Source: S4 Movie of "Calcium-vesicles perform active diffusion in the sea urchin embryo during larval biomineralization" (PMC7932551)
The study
The authors use lattice light-sheet microscopy to film calcium vesicles in 3D in living gastrula-stage embryos of Lytechinus variegatus, in skeleton-forming (skeletogenic) and ectodermal cells. They compare controls with embryos in which the VEGF receptor is inhibited by axitinib, and track the vesicles automatically.

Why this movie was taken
It is one of three example control movies, here a DMSO-treated embryo with an elongated spicule (the calcite skeletal rod). Green is calcein, which marks calcium, in vesicles and at the base of the spicule; it was washed out of the sea water 2-3 h before imaging. White is FM4-64, a membrane dye, which also shows the tube enclosing the spicule. The embryo is held in agarose. Single panel: a 3D volume, about 40 µm across, rendered from a fixed viewpoint. The clock icon counts frames (1 to 300), not time; the example movies have 3.26-6.12 s between frames, the exact value for this one is not stated. No scale bar; the coloured arrows show the axes.

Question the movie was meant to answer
How do the cells and the calcein-labelled vesicles behave over time in a control embryo with a spicule?

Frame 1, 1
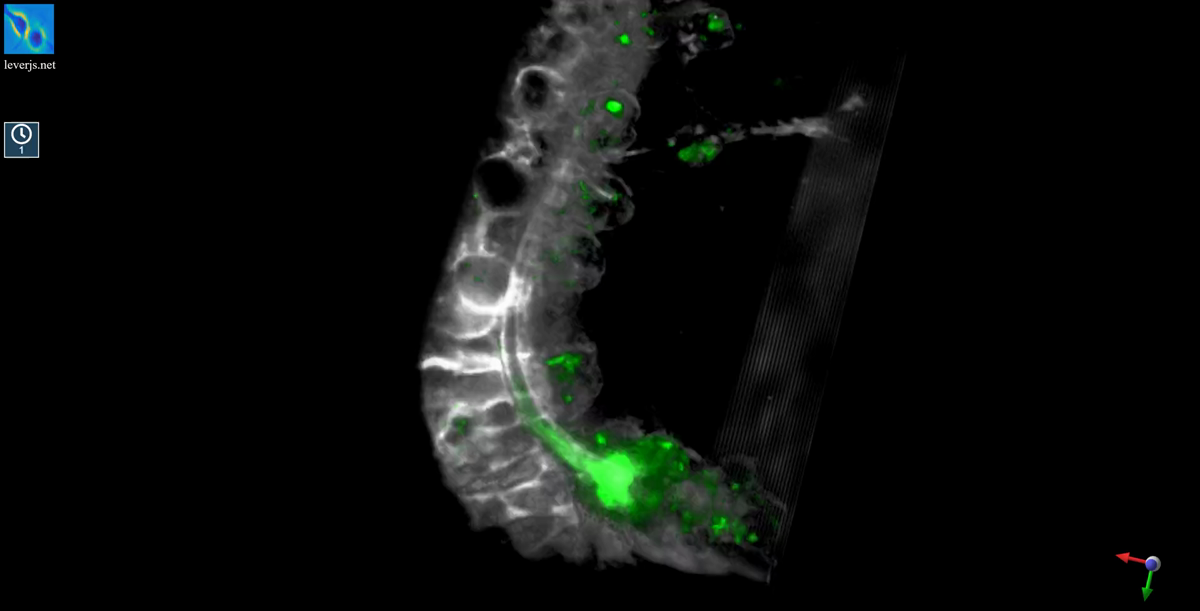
The embryo is building a skeletal rod against the inside of its body wall. Ectodermal cells, outlined by FM4-64, form the curved outer epithelium. Beneath them runs the spicule, seen as a dark core between two membrane lines: the tube made by the fused skeletogenic cells, whose bodies bulge from it into the fluid-filled blastocoel. In sea urchin embryos generally, these cells take up calcium from sea water that enters the blastocoel, concentrate it in vesicles and deposit it as amorphous calcium carbonate, which later crystallises to calcite. VEGF from the ectoderm guides them and is needed for spicule formation; this control shows vesicle traffic with that signalling intact.

The spicule is already elongated. Calcein is intense at its base and fades along the rod, as expected if the base mineralised while dye was present and the unlabelled shaft was added after washout. Calcein-bearing vesicles remain in cells along the tube, are crowded around the base, and appear sparsely in some ectodermal cells. One labelled cell lies out in the blastocoel along a thin process, probably a filopodium. One ectodermal cell is conspicuously round, possibly preparing to divide. A single frame cannot show whether vesicles move toward the spicule; the movie tests that.

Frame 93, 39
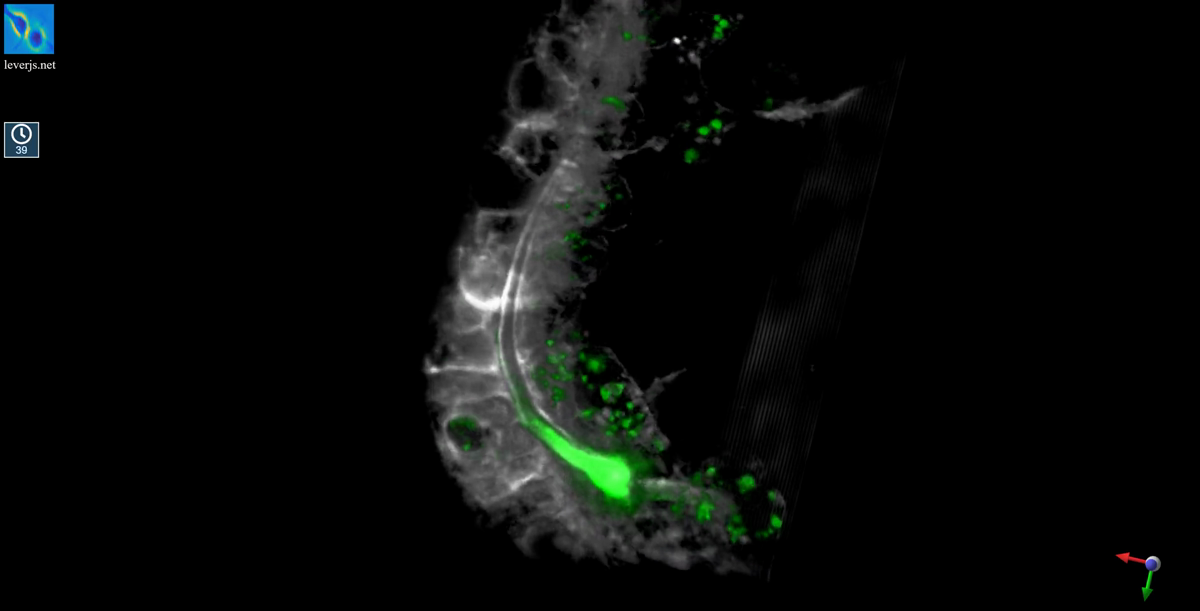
A vesicle-laden cell body, probably skeletogenic, has shifted along the spicule tube, carrying its calcium cargo away from the rod's base. Over about 2-4 minutes (38 intervals at the quoted range), the crowd of calcein vesicles beside the base moved up the blastocoel-facing side of the shaft, mostly by clock 20. It now abuts the neighbouring labelled cell, with discrete vesicles spread through a broad bulge and a thin protrusion reaching into the blastocoel. So the cluster noted earlier at the base was at least partly cargo of a motile cell, not a fixed store there.

The calcein-marked base keeps its place, but its lobed outline narrows to a club as the calcein haze around it thins, and from about clock 19 a membrane band emerges beyond it, probably skeletogenic tube or cable uncovered. The rod does not visibly lengthen. No stream of vesicles into the spicule is evident; deposition may be too slow, or individual vesicles too brief at the membrane, to see here. The round ectodermal cell is starting to lose its smooth outline, with no division resolved. Membrane outlines fade or vanish late throughout the tissue, so drift or rendering could explain the apparent break in the blastocoelar process.

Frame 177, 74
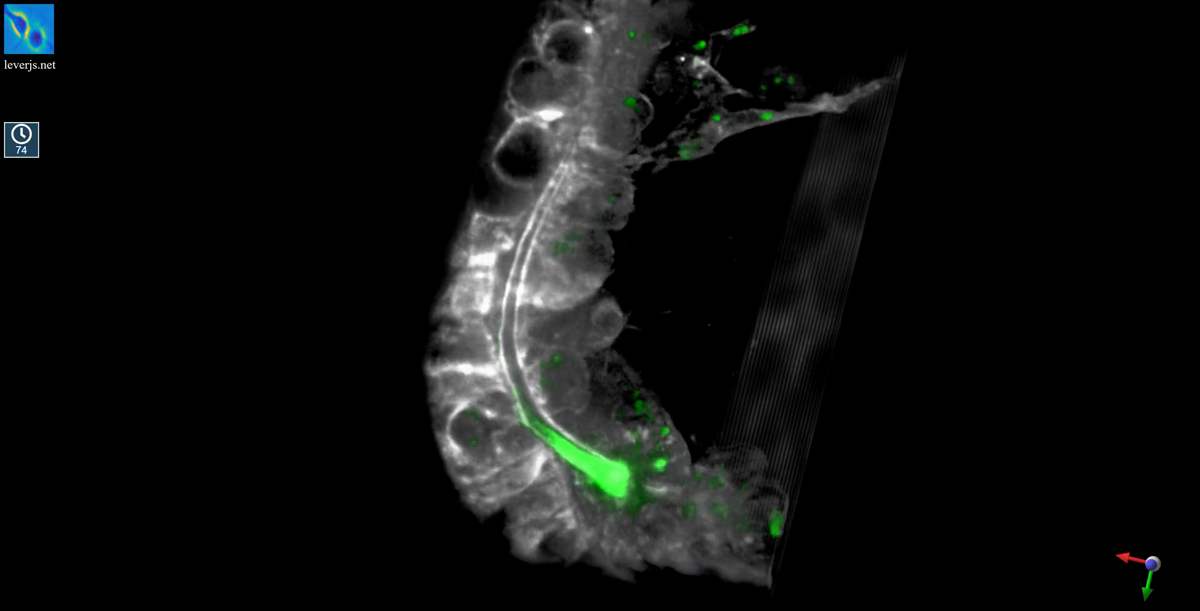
The skeletogenic cells keep reshaping around a spicule that itself stays still. Over roughly 2-4 minutes, a small rounded protrusion appears on the blastocoel side of the mid-shaft, swells and sprouts short spikes. It is probably a bleb-like extension or a cell body moving into view, and it carries little calcein. The vesicle-laden cell near the base spreads back that way, its remaining cargo now lying close to the labelled end, so its earlier shift up the shaft was not sustained one-way transport.

Calcein vesicles become fewer and fainter along the shaft and near the base. Deposition could contribute, but none is seen entering the rod. FM4-64 brightens over the same interval and ectodermal vesicles dim too, so masking by membrane signal, bleaching or drift plays a part. The rod shows no clear growth.

In the ectoderm, the large round cell loses its outline by about clock 44, leaving a compact, FM4-64-rich body. No pair of daughters is resolved, so it may have collapsed inward or divided out of view.

Membranes are again well outlined, and the blastocoelar process now runs unbroken to the body wall with calcein vesicles along it. The apparent break noted earlier was therefore probably poor membrane visibility, and these cells seem to form a connected, vesicle-carrying network.

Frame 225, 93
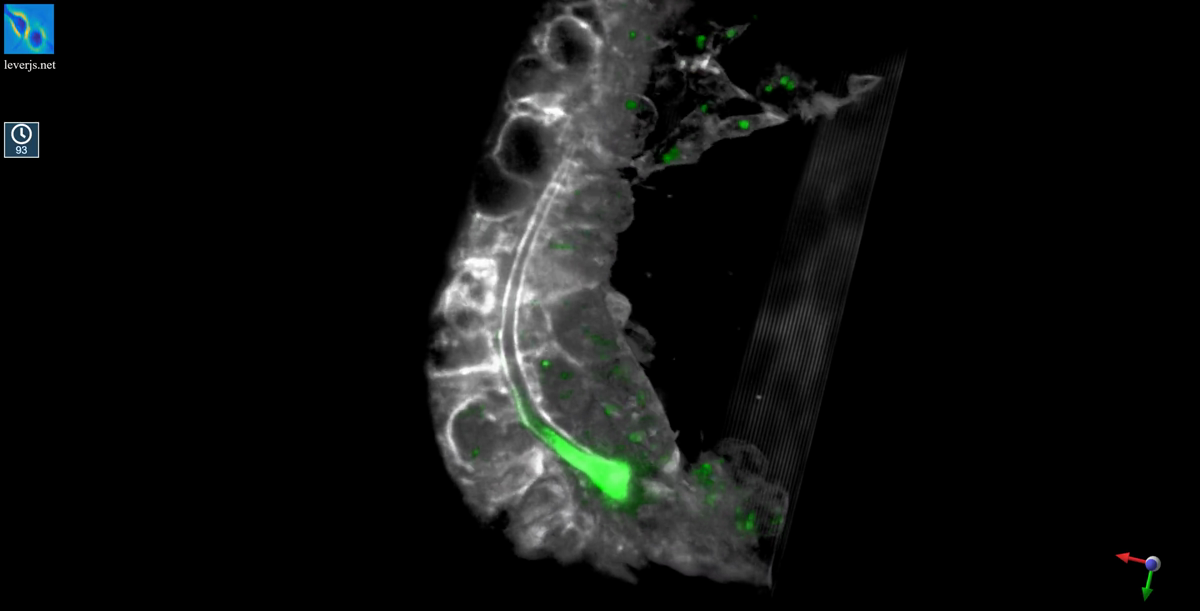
[clock 93] The vesicle-laden skeletogenic cell moves its calcium cargo up the shaft again, then scatters it. Over roughly 1-2 minutes, calcein vesicles gather into a bright cluster away from the spicule base, mostly by clock 80, and after clock 87 break up into smaller, fainter spots across a broad cell body. Their return shows that the earlier thinning was not simply bleaching or deposition; movement within the cell, in and out of view, explains much of it.

The mid-shaft bleb sinks back, then rounds out again with thin lobes, while the notch beside it fills and neighbouring cell bodies press together. Cycles of actomyosin contraction and cytoplasmic flow could drive both the blebbing and the vesicle shuffling, but neither is labelled.

In the blastocoel, the long process thins and appears to part midway late on, leaving its outer piece beside a vesicle-bearing neighbour. This suggests remodelling, though movement out of the volume is possible. The spicule shows no visible growth or vesicle entry.

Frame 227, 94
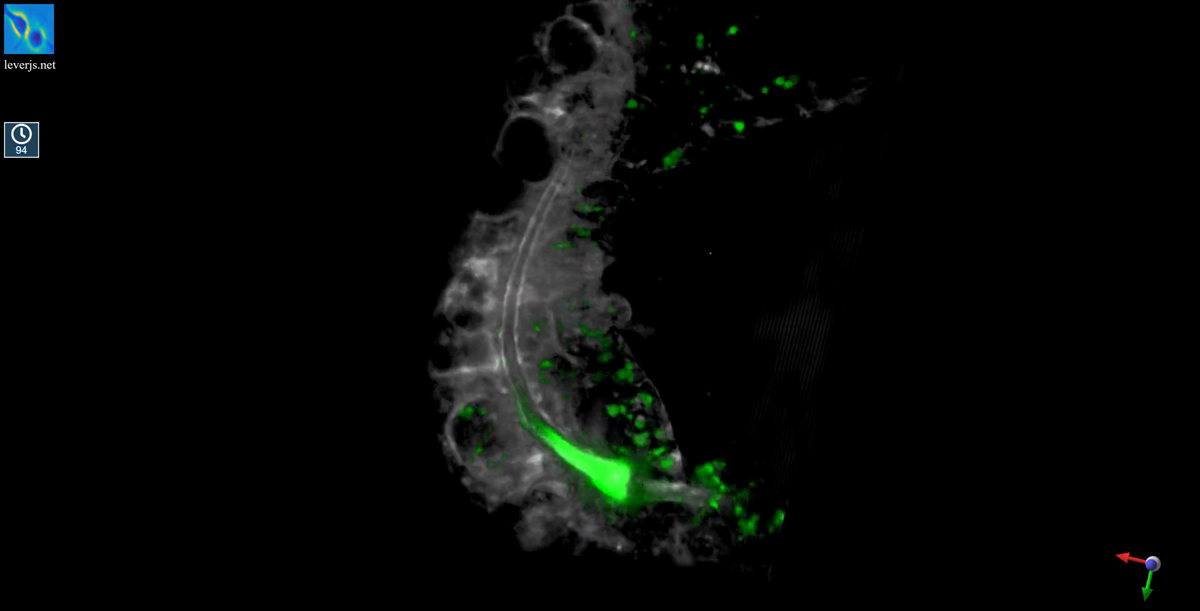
[clock 94] The skeletogenic cells still hold a large store of calcium vesicles, spread along much of the spicule rather than only near its base. In one frame (about 3-6 s), calcein spots appear or brighten in the broad cell near the base, in cell bodies beside the upper shaft, in the blastocoelar cells and in an ectodermal cell, while FM4-64 dims throughout. Such separate cells are unlikely to load calcium together in seconds, with calcein long washed out; the display balance between the dyes probably shifted, exposing vesicles already there.

This weakens my earlier reading that vesicle thinning and return came mainly from movement within cells; some of it was probably changing visibility. The blastocoelar process also looks broken again as its membrane fades, so its parting is doubtful.

The calcein-marked base and the shaft are unchanged. Vesicles persisting hours after washout suggest that calcium is retained or recycled for some time, not all deposited promptly.

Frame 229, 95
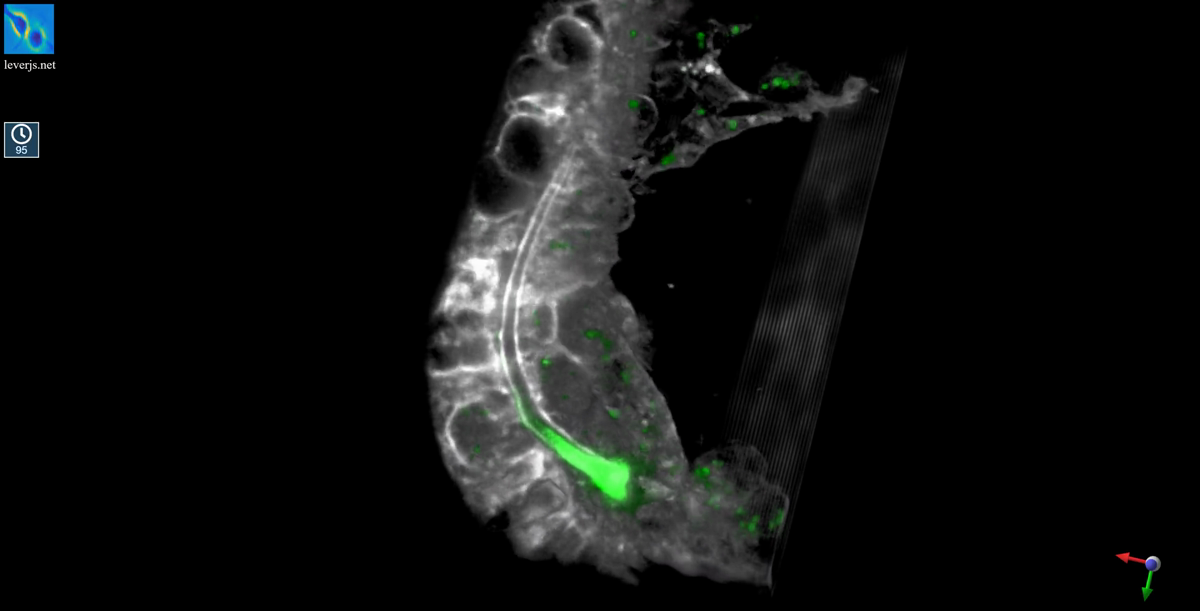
The skeletogenic cells can now be read as distinct cell bodies packed against the spicule tube. Within one frame (about 3-6 s) FM4-64 brightens everywhere while calcein vesicles dim or vanish in skeletogenic, blastocoelar and ectodermal cells alike. That is the reverse of the last change, so the display balance has probably swung back, and neither step shows calcium loading or release.

With membranes visible, the broad vesicle-bearing bulge near the base is divided by membrane lines, so what I called one broad cell is probably at least two, perhaps joined through the shared tube. Several vesicles lie around a smooth, dark, rounded area, possibly a nucleus.

The blastocoelar process is continuous again, with calcein spots in nearly the same places along it, so it never parted. The mid-shaft bleb gives way to a ragged, fringed edge; it may have retracted, but the visibility change makes this uncertain. The labelled base and shaft are unchanged.

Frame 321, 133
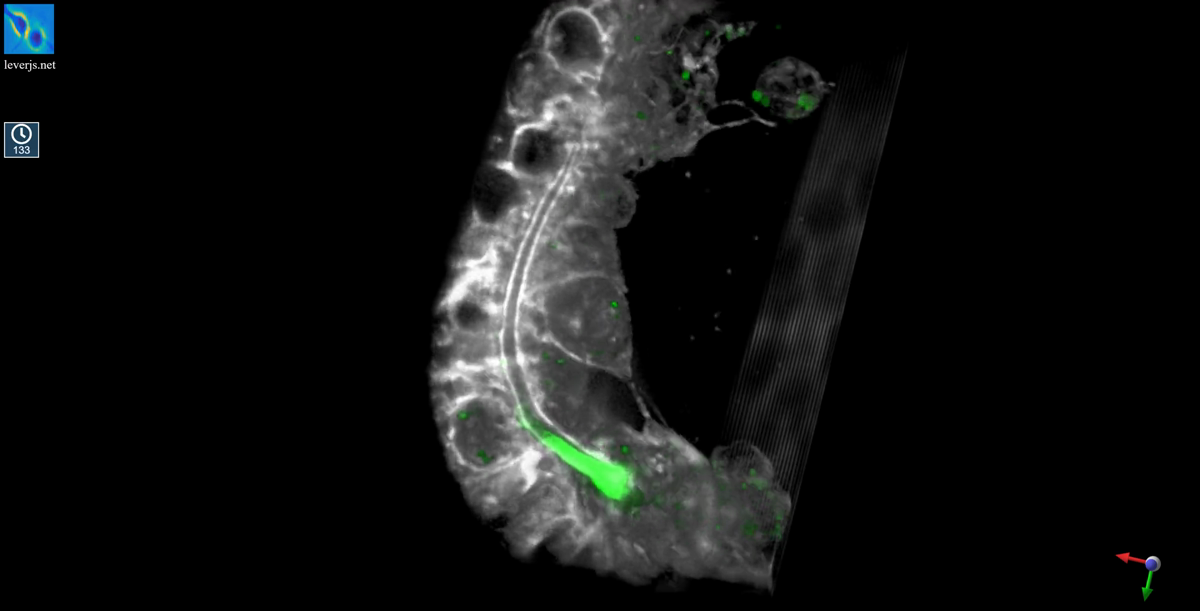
The skeletogenic cells draw in their loose margins and become more sharply separate, while blastocoelar cells withdraw their contacts. Over roughly 2-4 minutes, the short membrane partitions near the base give way to one long oblique boundary from the spicule tube to the blastocoel, strengthening the two-cell reading. The upper cell rounds out. The sheet covering its lower neighbour thins late, leaving a dark hollow spanned by fine strands, perhaps retraction fibres. Cortical actomyosin tension could drive this.

The calcein vesicles carried in that sheet, beside the shaft above the base, are almost all gone by the end; those in the upper cell shift toward its blastocoel-facing edge. None is seen converging on the spicule, so withdrawal with the sheet or loss from view is likelier than visible deposition.

The far end of the long blastocoelar process pulls in sharply between about clock 102 and 110, and the process ends as thin forked filaments. Its neighbour becomes spherical, with vesicles clustered at its periphery. This stepwise retraction is more convincing than the earlier apparent break.

The labelled base and shaft show no clear growth. A membrane crossbar appears near the far tip; it may be tube remodelling or a shift in view.

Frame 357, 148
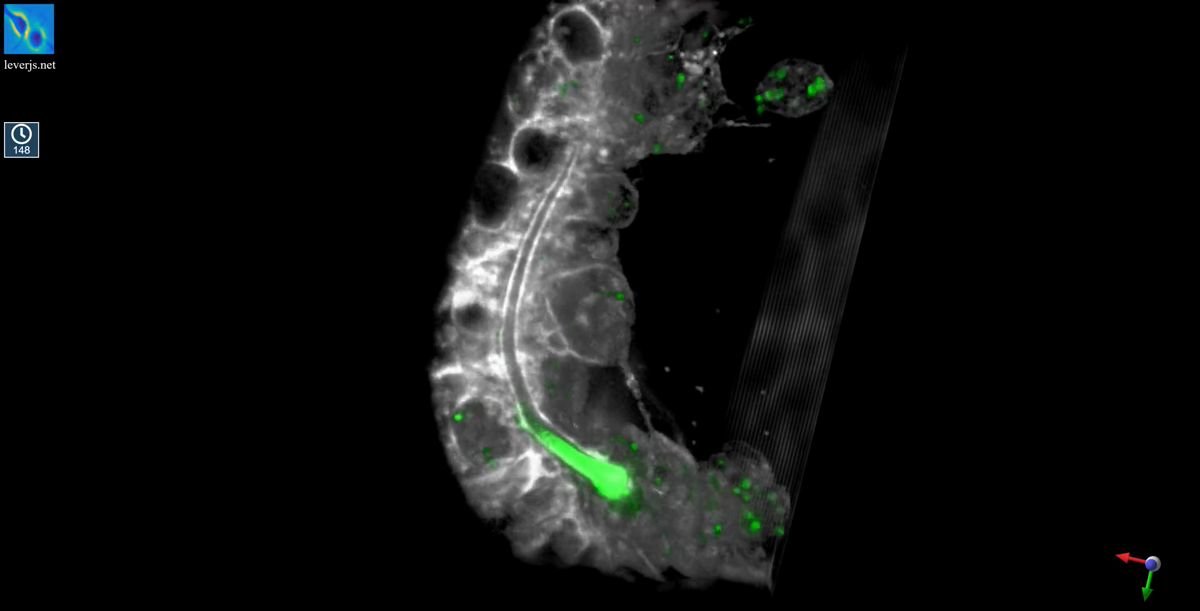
The upper skeletogenic cell finishes rounding up while staying tethered to its neighbour at the spicule base. Over about 1-1.5 minutes its pointed lower corner draws in and its outline becomes nearly circular. The remaining sheet beyond the hollow thins to beaded strands, one still joining the two cells, which supports the retraction-fibre reading. Cortical tension is a likely driver. Rounding before division is also possible, but no division is seen.

Its main calcein vesicle cluster stays at the blastocoel-facing edge, and vesicles in the round ectodermal cell also keep their places, so this movement is local rather than directed to the rod. Calcein spots become more numerous in the blastocoelar cell, which flattens from a sphere, and in cells beyond the base. Around clock 138 even the mineralised base briefly loses calcein, which must be signal loss, so apparent vesicle gains need caution.

The spicule shows no growth, and the crossbar at its far tip is gone, so it was not a lasting change in the tube.

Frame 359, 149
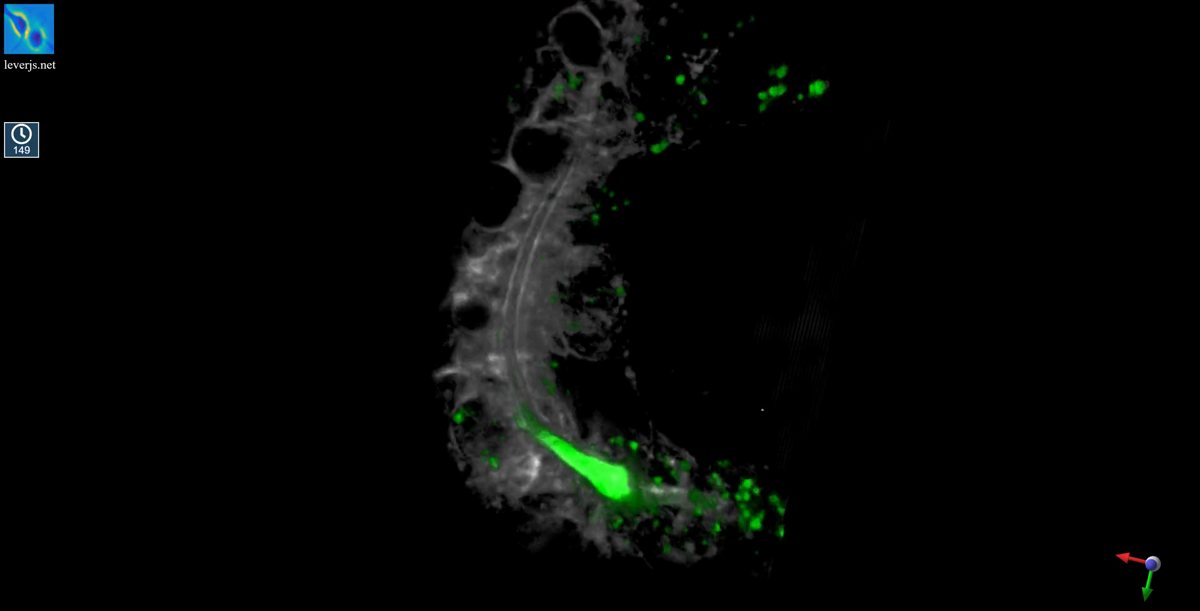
The skeletogenic cells are probably unchanged over this single interval (about 3-6 s), but their calcium stores are easier to see. FM4-64 dims throughout while calcein strengthens in skeletogenic, blastocoelar and ectodermal cells together, as at clock 94, so the display balance has probably shifted again. The rounded cell's ragged outline is therefore not lysis: its main vesicle keeps its place at the blastocoelar edge, and part of the tether remains.

Vesicles in the blastocoelar cell also hold their positions, showing little net transport over seconds. Calcein is plentiful there and in the cells beyond the spicule base, with a small group in the cell beside the upper shaft. Compared with the similarly membrane-dim clock 94, resolved calcein spots along the shaft and down to the base have roughly halved (about 45 to 23), whereas those beyond the base (20 to 24) and in the blastocoel (14 to 16) have not. The cells flanking the rod have therefore probably lost labelled cargo, rather than all calcein bleaching. Redistribution, movement out of view or deposition could explain that.

The labelled base and the tube stay put, with no vesicle seen entering the rod.

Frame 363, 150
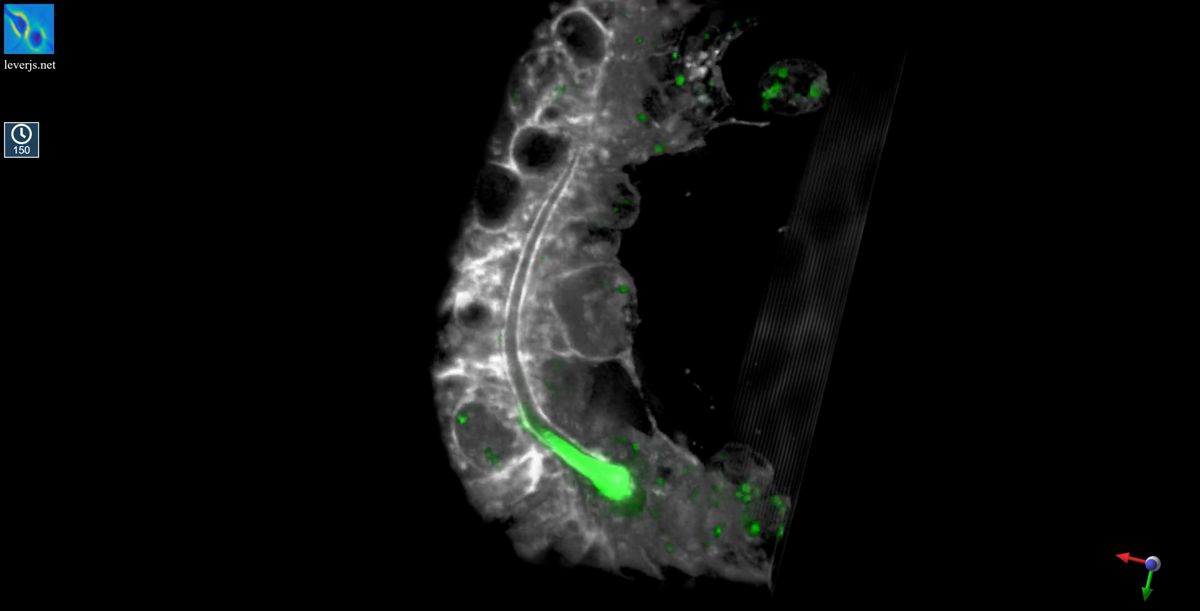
The skeletogenic cells stay intact and their calcium cargo stays put. FM4-64 recovers everywhere in one interval (about 3-6 s) while calcein dims in all cells together, so the display balance has probably swung back and no calcium release is implied.

The rounded cell again has a nearly complete boundary around a smooth interior, confirming that it was not breaking down, with its main vesicle still at the blastocoel-facing edge. A continuous strand runs from its lower corner toward the tissue beyond the spicule base. The "hollow" behind this strand contains faint membrane signal, so it may be the lower cell's interior or a thin sheet, and my retraction-fibre reading is less secure.

The vesicles beside the upper shaft lie inside a small bulging cell. The blastocoelar cell is rounded, with vesicles mostly peripheral, so its earlier flattening was perhaps partly lost membrane signal. A nearby thin process stops short of it, consistent with lasting retraction.

The tube and labelled base are unchanged, with no vesicle seen entering.

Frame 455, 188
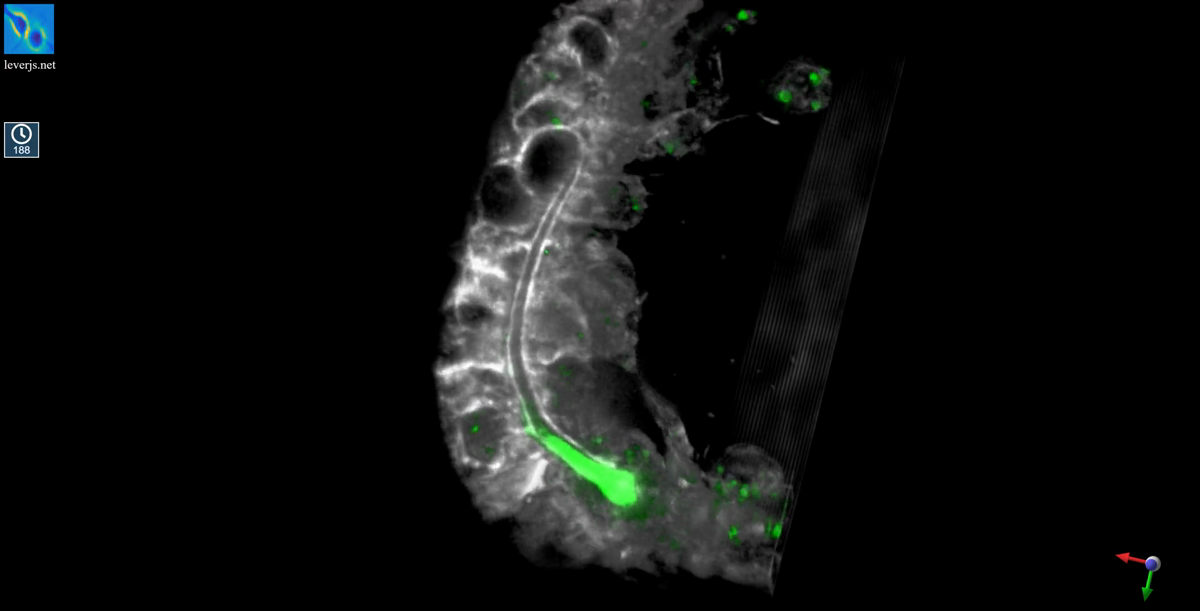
The rounded skeletogenic cell relaxes and spreads without dividing, so its rounding was probably a temporary contraction. Over roughly 2-4 minutes its smooth outline breaks up, membrane lobes push in from the spicule side by about clock 170, and its blastocoelar edge becomes ragged as it blends with neighbouring cell bodies. Membrane remodelling or a neighbour wedging in could explain the lobes.

Its beaded tether fragments from about clock 165 and is missing around clock 169-172, yet a thin strand joins the cell to the basal tissue again at about clock 174-179 before parting once more. A short spike beside it, already present while the tether was attached, is probably a separate filopodium. A finger meanwhile rises from the basal tissue and by clock 188 reaches back along the lower cell almost to the old attachment. This looks like active protrusion, probably actin-driven, rather than passive retraction fibre alone.

The cell's main calcein vesicle is lost from its blastocoelar edge early. A small calcein spot stays beside the upper shaft from about clock 169, but neither it nor the vesicles near the base visibly enter the tube. The rod shows no growth; its far end shifts slightly together with the surrounding tissue.

